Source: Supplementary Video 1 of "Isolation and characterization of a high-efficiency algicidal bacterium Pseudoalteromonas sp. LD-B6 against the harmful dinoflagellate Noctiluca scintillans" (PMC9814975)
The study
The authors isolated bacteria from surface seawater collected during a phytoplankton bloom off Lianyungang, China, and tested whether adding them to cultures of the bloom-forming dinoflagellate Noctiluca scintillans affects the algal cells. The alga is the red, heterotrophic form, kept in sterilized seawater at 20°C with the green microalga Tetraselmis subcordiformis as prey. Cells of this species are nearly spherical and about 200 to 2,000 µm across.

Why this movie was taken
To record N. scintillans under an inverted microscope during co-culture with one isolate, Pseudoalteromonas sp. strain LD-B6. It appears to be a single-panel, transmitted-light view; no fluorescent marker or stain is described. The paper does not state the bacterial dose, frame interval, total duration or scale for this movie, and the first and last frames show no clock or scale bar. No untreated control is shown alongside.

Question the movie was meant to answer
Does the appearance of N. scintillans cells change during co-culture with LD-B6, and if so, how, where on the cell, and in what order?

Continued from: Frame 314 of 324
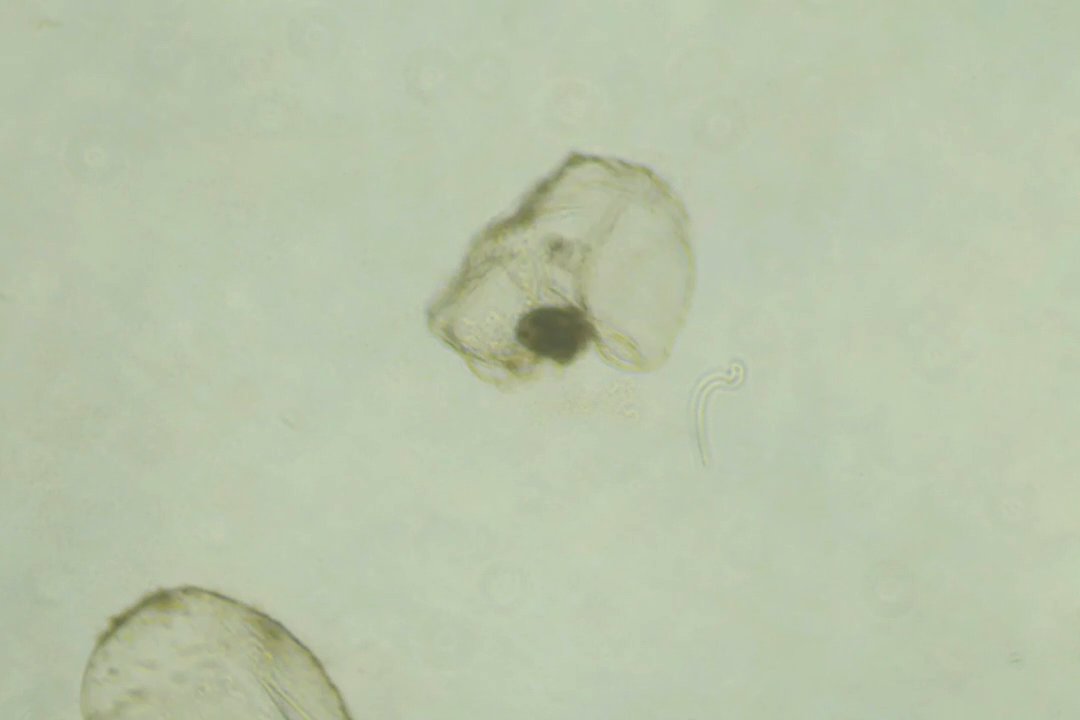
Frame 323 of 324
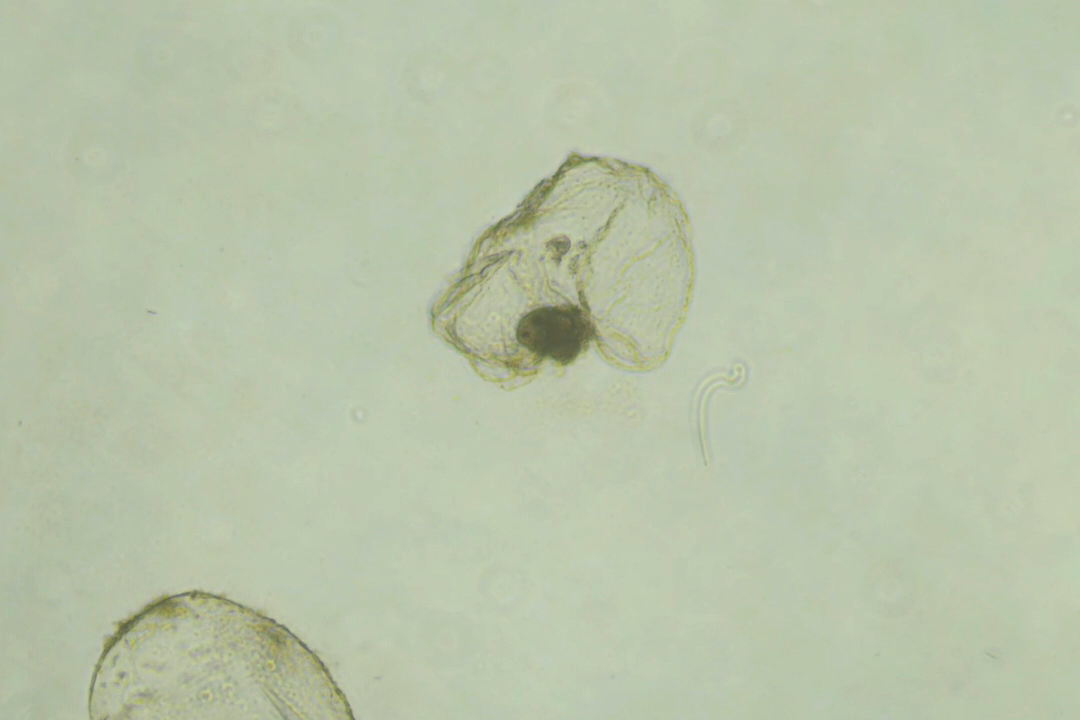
The opened cell is close to a settled, collapsed state but still draws in very slowly, by about half a percent of its width, at the pace it had around the 7 h label. Sharpness returns mostly in one frame step and fully over the next few. The pleats, strands, vacuolar inclusion and the fine wrinkles on the far wall then reappear where they were before the blur, so nothing had broken down. Those wrinkles show that slackness extends over the whole pellicle.

The oral cytoplasm remains dense and tethered, and the granules outside the mouth, there from the beginning, do not spread. Specks in the water drift slowly, and no swimming body is evident. The neighbouring cell shifts slightly and is still rounded, with particles on its surface, but its visible margin stays crinkled, so it too may be losing turgor.

Overall, this cell's oral cytoplasm gathered while the adjoining pellicle thinned, then the pellicle opened there, and gradual deflation and pleating followed. That order favours local failure near the mouth over general dissolution. The neighbour's late wrinkling hints at a shared stress, but without a control the movie cannot show whether LD-B6 caused either change.

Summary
*Noctiluca scintillans* keeps its volume by enclosing vacuolar sap within a thin cytoplasm and flexible pellicle, with dense cytoplasm anchored at the mouth. The complete cell starts closed and rounded (frame 1). By frame 42 its two dark oral lobes have gathered into one mass while cell diameter holds. A thin, pale stretch of margin beside this mass roughly doubles in length by about frame 80. Between frames 85 and 86, just before the 6 h label emerges, the pellicle opens there, without any sign of a long skip.

The cell then slackens. Its margin wrinkles and its free edge curls (frame 130), the wall sinks toward the tethered mouth (199–202), and deep pleats form (203–241). Around the 7 h label it still shrinks slowly, and by frame 323 it is a crumpled envelope, roughly a quarter smaller in width and height. The oral mass stays compact and attached. Sap loss through the opening probably drives the collapse, with cytoplasmic contraction possibly helping. The neighbour stays rounded, but from about frame 270 its visible margin turns from smooth to finely crinkled. Playback is uneven: most images are shown about three times between frames 86 and 197 and once afterwards. The fast sinking at 199–208 is therefore partly, though probably not wholly, apparent.

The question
Partly answered. One cell clearly changes, in this order: oral cytoplasm gathers (mostly frames 30–42) while the adjoining margin thins (frames 1–80), the pellicle opens there (85–86), the envelope deflates and wrinkles (86–202), then it pleats and crumples (203–323). The first visible breach is local, near the mouth. Most of the pellicle remains, and no cytoplasmic spill is seen; the faint granules outside the mouth were there before the breach. A second, partly visible cell begins to wrinkle much later.

The movie does not show that LD-B6 causes this. There is no control, individual bacteria are not resolved, and only one complete cell is followed. What the hour labels count from is also unstated. Another *Pseudoalteromonas* strain is reported to fragment the cell wall of the dinoflagellate *Karenia mikimotoi* [PMC9241683], so bacterial damage is plausible, but this view cannot report it.

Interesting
1. Oral gathering and thinning of the adjoining margin precede the breach. Contraction may stretch the pellicle at its anchorage, bacterial enzymes may weaken it there, or both changes may follow an earlier injury. The order is clear in this cell; the link is a guess. Test it by imaging many treated and untreated cells at a known frame rate, with actin and calcium inhibitors.

2. The neighbour, which carries surface particles, wrinkles only late and shows no breach in the part in view. Cells may differ in susceptibility, physiological state or local bacterial exposure, or a shared handling stress may reach them at different times. I am confident that its margin roughens, less so that it is losing turgor, because it also drifts and may roll. Test it with labelled LD-B6, a membrane-integrity dye and survival times for many whole cells.

3. A hooked filament resembling a shed tentacle, with a patch of granules nearby, lies beside the cell from the first frames. If they came from this cell, the mouth region may have been altered before recording began. Tentacle loss is also known during *Noctiluca* gamete formation, so it need not mean bacterial damage. The filament's identity is plausible; the origin of both is unknown. Test it by imaging single cells from before LD-B6 addition, alongside culture-filtrate and no-bacteria controls.

